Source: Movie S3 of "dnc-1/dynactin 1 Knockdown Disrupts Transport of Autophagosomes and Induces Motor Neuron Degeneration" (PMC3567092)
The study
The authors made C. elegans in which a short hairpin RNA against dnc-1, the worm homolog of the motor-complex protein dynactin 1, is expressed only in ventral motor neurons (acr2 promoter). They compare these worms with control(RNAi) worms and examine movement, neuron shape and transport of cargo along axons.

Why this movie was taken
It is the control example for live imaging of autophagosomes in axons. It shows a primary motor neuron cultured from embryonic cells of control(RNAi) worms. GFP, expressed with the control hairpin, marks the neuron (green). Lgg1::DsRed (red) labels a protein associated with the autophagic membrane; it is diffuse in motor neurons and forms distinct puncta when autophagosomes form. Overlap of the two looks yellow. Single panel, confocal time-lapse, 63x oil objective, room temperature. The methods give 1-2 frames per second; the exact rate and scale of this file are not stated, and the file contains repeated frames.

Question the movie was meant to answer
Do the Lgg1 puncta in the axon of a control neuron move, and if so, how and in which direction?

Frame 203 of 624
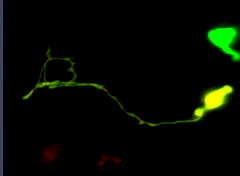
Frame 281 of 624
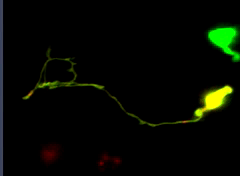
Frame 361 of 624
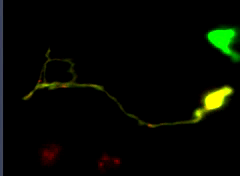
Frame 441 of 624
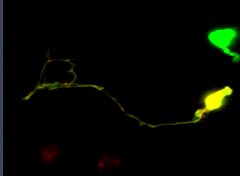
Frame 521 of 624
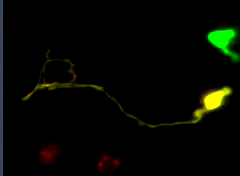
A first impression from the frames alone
Autophagosomes pass all the way round an apparently closed branch loop, in both directions, as if the neurite were continuous with itself. Seen in frames: Lgg1 puncta climb the near arm, cross the top and come down the far strand to the thick segment or terminal process (227-241, 391-405), and one goes the opposite way (423-435). Established: an organelle cannot cross two plasma membranes that merely touch, and some C. elegans neurites can fuse with themselves through fusogens. Inference: if the two arms are separate branches that met, complete passage implies cytoplasmic and microtubule continuity, so a self-fused branch or a ring formed by splitting of a spread growth cone. Traffic both ways could also mean mixed microtubule polarity in the ring. The loop could instead be a single branch overlying the thick segment at one end, with the join only apparent.

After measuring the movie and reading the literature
Autophagosomes follow a coiled axon, not a ring
In one cultured worm motor neuron, autophagosomes travelled round an apparent loop three times, in both directions, but they reached or left it by a switchback along two side-by-side strands, so the loop looks more like one axon folded back and crossing itself than a ring fused shut.

The first reader saw autophagosomes go round a loop at the far end of one cultured control motor neuron, in both directions, and suggested the neurite had fused with itself. What would settle this, a membrane marker or photobleaching across the joins, does not exist for this cell, so the joins are untested directly.

The movement is real. With repeats removed and drift corrected, three loop passages can be followed image by image: two up the near arm, over the top and down the far strand (frames 225-241 and 391-407), and one the opposite way (421-435).

The ring reading is not supported. The thick segment at the loop's base is two parallel strands. All 39 red detections on that stretch fall into two groups, 31 on the upper line and 8 on the lower, with an empty gap. In 9 of 9 transits with a measured strand position, puncta on the near arm came from or went to the upper strand, and puncta on the proximal axon used the lower; none crossed directly. The reverse traveller is the clearest: after leaving the loop it went back along the upper strand, turned at the left end and moved onto the lower strand rather than taking the short way to the cell body. A kymograph along one unbranched path fits all three journeys.

The best explanation, inferred, is one axon folded back and coiled over itself, or a branch lying along its parent, with ordinary two-way transport. Continuity along the travelled path is seen; fusion and mixed microtubule polarity are not needed and not tested.

Evidence against certainty: images are about 10 s apart by the figure's stamps. Of four turns at the left end, two had another punctum nearby, so identities could swap across the junction with the terminal process, and the second traveller meets a parked punctum there at 407-417. An unused or unresolved join at that point remains possible.

The paper reports movement toward and away from the cell body. Fig 7A marks what looks like the first traveller before the loop and on the far strand, without describing the route and with the loop's top cropped. Figs 8, 10, 11, S1 and S2 show no loop. Two other movies have no loop to test. Fusion of injured C. elegans neurites is known; this movie adds no evidence for it. What is left is modest: in this one cell, cargo tracks show a path that the outline hides.

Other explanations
1. Self-fused ring (first reader). For: outline looks closed; C. elegans neurites can fuse after injury; left junction unresolved, 2 of 4 turns ambiguous. Against: 0 shortcuts in 9 measured transits at the near-arm foot; C takes the long way. A fused join that cargo does not use is not excluded. About 0.08.
2. Branch node at the left end, with the upper strand a branch growing back along the trunk. For: puncta turn within a few px of the terminal process; compatible with every track. Against: no resolved direct trunk-to-terminal passage. Still a tree unless the far strand joins there too. Included in the 0.75 for coil or tree.
3. Ring left by a split growth cone. For: spread distal arbor with spikes. Against: same as 1. About 0.04.
4. Different puncta make the two halves of the loop. Against: one bright spot in successive images through the arm, top and far strand in A, B, C. For: swaps are possible at the left junction (A, B) and terminal process (B/C). About 0.05 for the loop itself.
5. Mixed microtubule polarity. Not needed, since puncta reverse elsewhere on this axon and the paper reports both directions. Not tested.
6. Artefact. Repeats removed, drift corrected; green bleaching (near arm 78 to 27, far strand 32 to 5) cannot make moving spots. Rejected. Remaining probability: other layouts.

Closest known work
PMC3567092 (source, passages read; Fig 7 viewed): nearest. Same neuron, same puncta, two-way movement reported; what is left as new is only the route (hairpin on two strands, then loop) and that the outline is misleading.
PMC10167995 (opened): EFF-1-dependent fusion of cut PLM axons in C. elegans, with continuity tested. Bears on the rival; differs in injury, neuron and in vivo setting.
PMC10067779 (opened): review of EFF-1 and AFF-1 fusion in injured axons and dendrites; no cultured loop or cargo circuit in the passages read.
PMC5235353, PMC11455771, PMC5385568 (not opened, abstracts only): retrograde axonal autophagosome transport; no loop mentioned.
Searches for looped, spiral or self-fasciculating axons gave no match, which does not show absence from print.

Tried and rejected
Repeated frames and drift as the cause. My earlier strand comparison was sorted by y and so partly circular; rerun on all detections without sorting, it still gave two separate groups. My earlier count of 11 transits is narrowed to 9 with a measured strand position. Search for arm-proximal shortcuts: none. Arm spots that vanish and reappear at 475-535 are a parked punctum near the detection limit, not transits. A weak spot at (45,82) at frame 345, next to a moving terminal punctum, was already faint there at 341, so I did not read it as a crossing, but cannot exclude one. Inner far strand (x about 45): red excess never above 14.5, against 91 on the outer strand, so it is not a visible route.

